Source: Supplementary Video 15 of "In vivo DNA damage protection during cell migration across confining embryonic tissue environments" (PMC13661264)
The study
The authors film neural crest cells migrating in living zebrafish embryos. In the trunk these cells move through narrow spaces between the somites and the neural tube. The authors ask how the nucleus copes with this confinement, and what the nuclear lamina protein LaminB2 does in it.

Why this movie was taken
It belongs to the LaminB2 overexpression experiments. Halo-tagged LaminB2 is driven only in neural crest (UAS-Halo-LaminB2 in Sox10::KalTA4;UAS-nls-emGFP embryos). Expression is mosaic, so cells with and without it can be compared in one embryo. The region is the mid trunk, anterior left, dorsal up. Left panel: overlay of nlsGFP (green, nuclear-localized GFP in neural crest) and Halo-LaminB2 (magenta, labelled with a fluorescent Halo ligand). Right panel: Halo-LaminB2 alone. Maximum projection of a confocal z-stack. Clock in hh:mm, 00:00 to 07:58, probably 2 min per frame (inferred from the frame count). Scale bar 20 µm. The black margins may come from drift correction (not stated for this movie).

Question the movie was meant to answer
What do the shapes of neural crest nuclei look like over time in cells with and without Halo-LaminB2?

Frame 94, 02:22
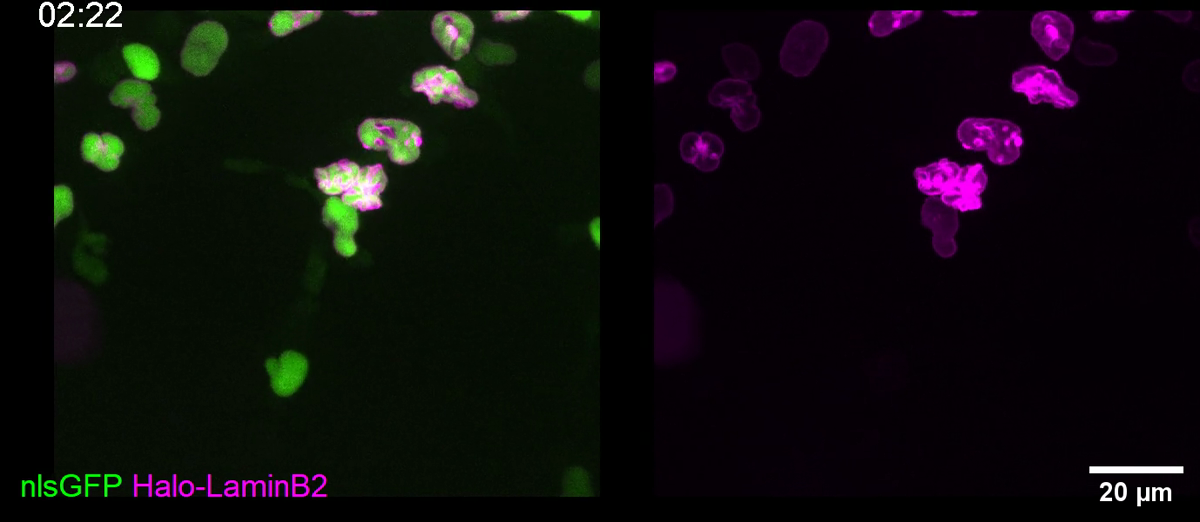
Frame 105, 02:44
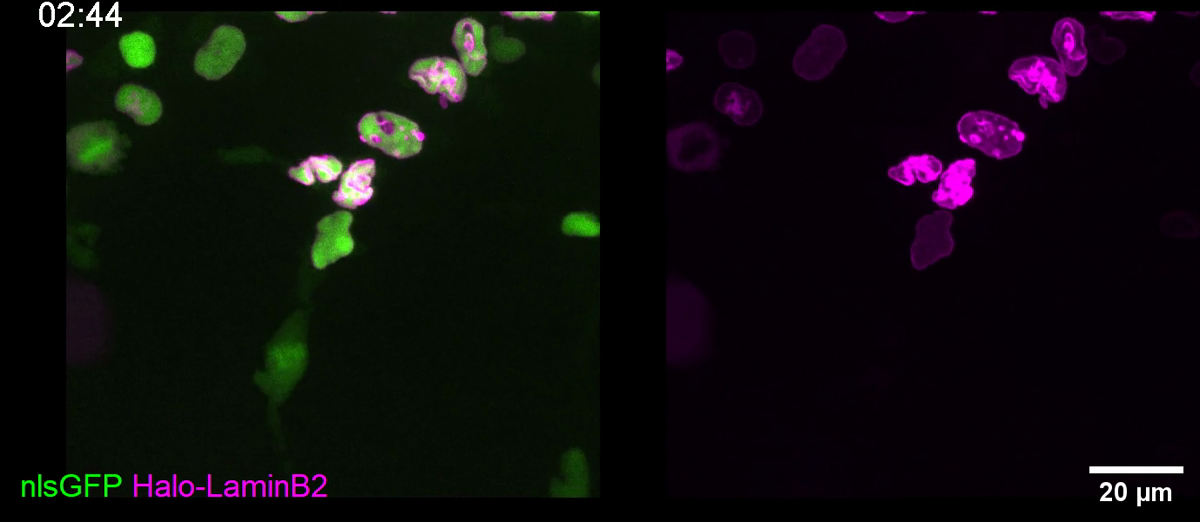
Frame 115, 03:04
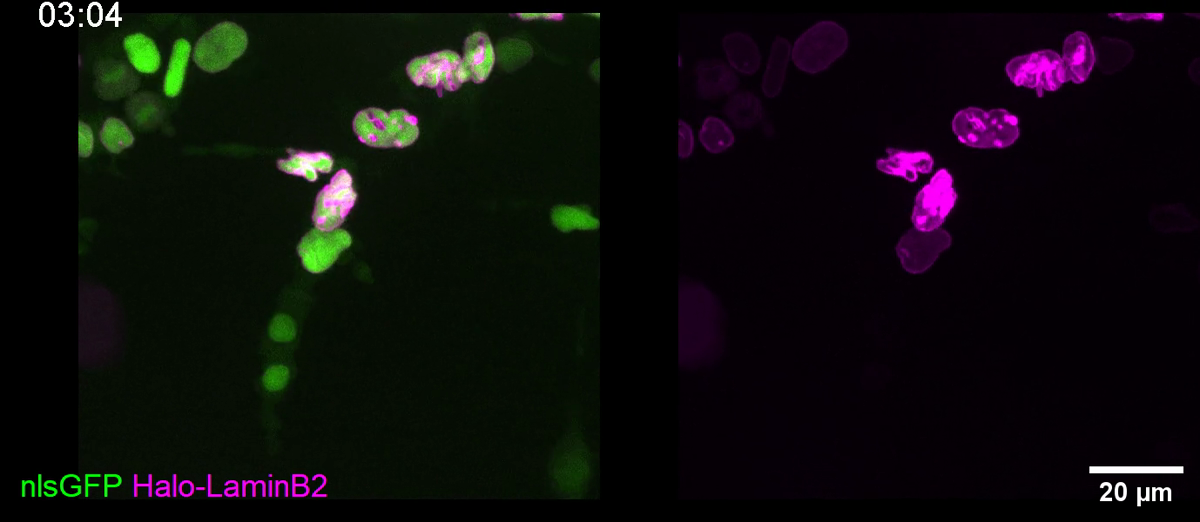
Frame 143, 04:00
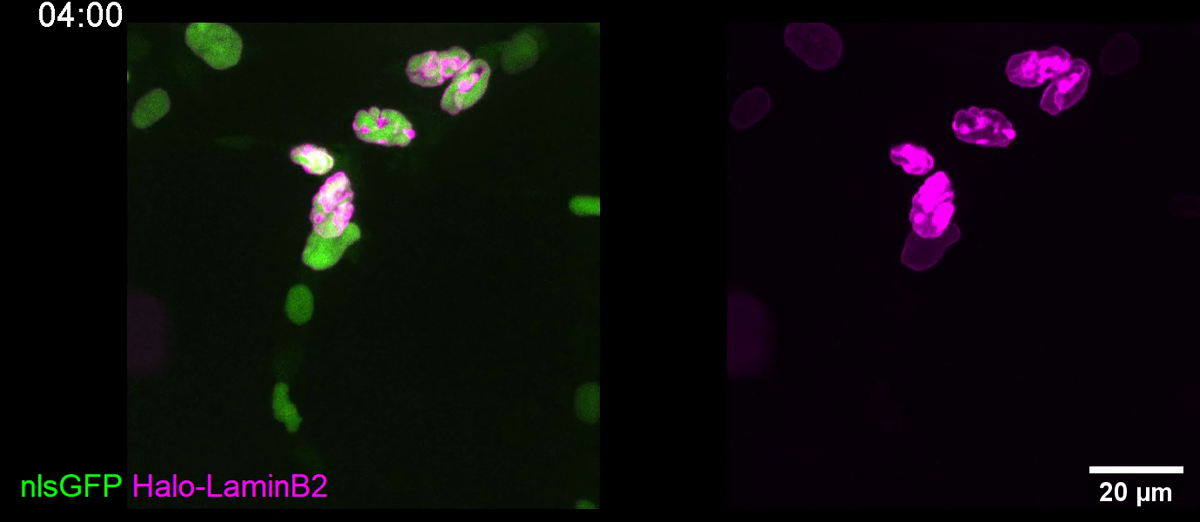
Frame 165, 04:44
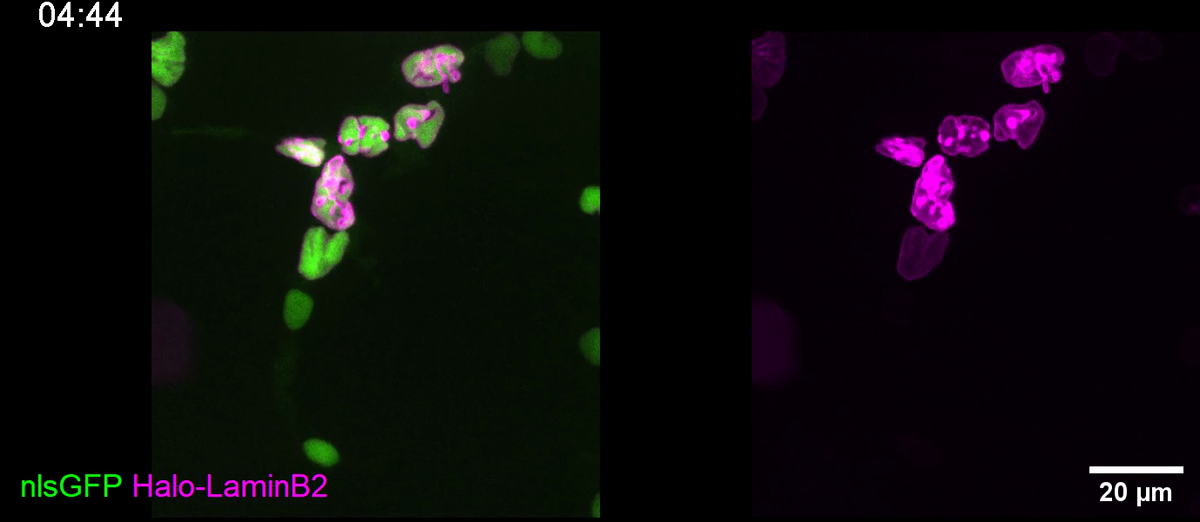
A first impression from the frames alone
A strong expresser keeps a central fold with one bright Halo focus, resembling the pre-mitotic folds, for hours without dividing. Seen: the two anterior-file nuclei gather Halo signal into a central focus with folds just before nlsGFP release (02:16-02:44). The notched strong expresser has a similar fold ending in a bright focus from about 03:38. By 07:16-07:58 its nucleus wraps around that focus, yet it keeps nuclear nlsGFP throughout. Established: centrosomes and microtubules can indent the envelope in prophase. Inference: the lasting fold could be a centrosome-held invagination, an arrested late G2 or prophase-like state, a channel through the nucleus, or simply a lamin aggregate on a crease. This offers a concrete route to the lack of divisions seen among strong expressers.

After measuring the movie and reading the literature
A lasting nuclear fold around a lamin bead
In one living zebrafish neural crest cell making much extra LaminB2, the nucleus kept a deep slit beside a bright lamin bead for more than six hours without dividing, and the bead was there before the slit; why it persists, and whether the cell is stalled before division, cannot be told from this movie.

What would decide this finding, a centrosome label, a cell-cycle reporter or a resolved membrane, is not in the movie. What is seen is one strong Halo-LaminB2 expresser whose nucleus keeps a deep slit beside a bright lamin bead for over six hours without releasing nlsGFP.

The slit is more than a bright streak. In 6 of 6 profiles nlsGFP falls to 34-52 between flanks of 137-171, with background at 18-19. Halo forms a wall on each side in 4 of 6; at frames 126 and 192 the printed values do not show it. The lines were placed on the darkest spot, without a control line.

It starts earlier than the first reader said. A bead with a GFP-poor spot is there at 00:02, and a cleft reaches it at about 01:02-01:20.

Both anterior-file cells do gather lamina centrally before dividing. Their focus-to-median ratio goes from 1.9 to 3.7 and from 1.8 to 4.2, though the second had stood at 2.8 earlier. Both round up, then release GFP at 02:30-02:34 and 02:42-02:46. One had been kidney-shaped for about 100 min, so a dent alone is not prophase.

The strong expresser shares some of this. Its bead rose 1.5-fold in about 24 min at flat median Halo, its solidity reached 0.98, and its largest area is in the dividers' range. After about 01:00 the bead is clipped, so its ratio can no longer be compared. Area later falls 37%, but a divider fell 31%. What separates it is that no envelope breakdown follows for hours. A late G2 arrest is therefore not excluded (about 10%).

I favour a persistent interphase fold from surplus lamina (about 60%). Two other strong expressers keep beads or folds, by eye, and excess CaaX lamins, LaminB2 included, are known to fold envelopes. Against it, a weak expresser also holds a long slit, and a multi-bead nucleus has no such cleft. A centrosome-held invagination remains possible (about 20%).

Four divisions were seen in low-Halo cells in about 58 nucleus-hours, none in about 59 strong ones: chance about 0.06-0.12 under equal rates, one embryo. Lamin excess suppresses fly stem cell proliferation. Nothing here ties the deficit to the fold.

The paper reports lasting deformation with Halo-LaminB2; the text I searched has no internal folds, beads or division by level. Its figures were unavailable and most review pages unread. None of five other movies could test repetition.

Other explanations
1. Centrosome- or microtubule-held interphase invagination (about 20%). For: single slit at a compact bead; D2 shows a concavity lasting about 100 min. Against: bead appears as an internal spot before the cleft. No label; not excluded.

2. Arrested late G2 or prophase-like state (about 10%). For: no division in 8 h; early bead rise (1.5-fold, flat median) and a solidity rise to 0.98 resemble the dividers; its largest area (about 1600 px) is in their range. Against: no release for hours, where the dividers released GFP within about 25-30 min of the final focus rise; area falls 37% in the last 2.6 h, but D1 also shrank 31% before division, so area does not discriminate. Later focus ratios are clipped and cannot test it. No cell-cycle marker.

3. Confinement crease (about 7%). For: crowded chain, and the weak neighbour has a slit. Against: persists when the nucleus stands free (frames 174-240).

4. Projection or display artefact (about 3%). Against: GFP gap in 6 of 6 profiles. For: Halo double wall in only 4 of 6; profiles were chosen at the darkest spot.

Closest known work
PMC9243388 (opened), nearest: review in which overexpressed CaaX lamins (A, B1, B2, Dm0) cause envelope growth, lobulation, folds and invaginations; lamin B2-GFP gives highly folded nuclei; centrosomes are noted near granulocyte invaginations. Same: folded envelope with excess B2. Left as new: a live migrating embryo cell followed for 8 h, bead seen before cleft, n = 1.

PMC5973253 (opened): Lamin or Kugelkern overexpression suppresses fly intestinal stem cell proliferation. Same direction as the division count; no folds followed to arrest in the passages read.

Abstracts only, not opened: PMC13327547 (progerin envelope remodelling), PMC5547041 (nascent lamins in nucleoplasmic reticulum), PMC2850381 (G2 centrosome tethering).

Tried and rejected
- Onset at 03:38: rejected, bead at 00:02 and cleft at 01:02-01:20.
- Thresholded area and GFP ratio in merged frames: dropped.
- 'No rounding' and 'no focus rise' as evidence against prophase: withdrawn; solidity reached 0.98, the bead rose early, and later values are clipped.
- 'Bead brightens with total Halo': withdrawn for frames 24-36.
- Double Halo wall in five of six profiles: corrected to four of six.
- Area fall as evidence against G2: not decisive.
- Division deficit: suggestive only, one embryo.
- First script failed on a missing module.

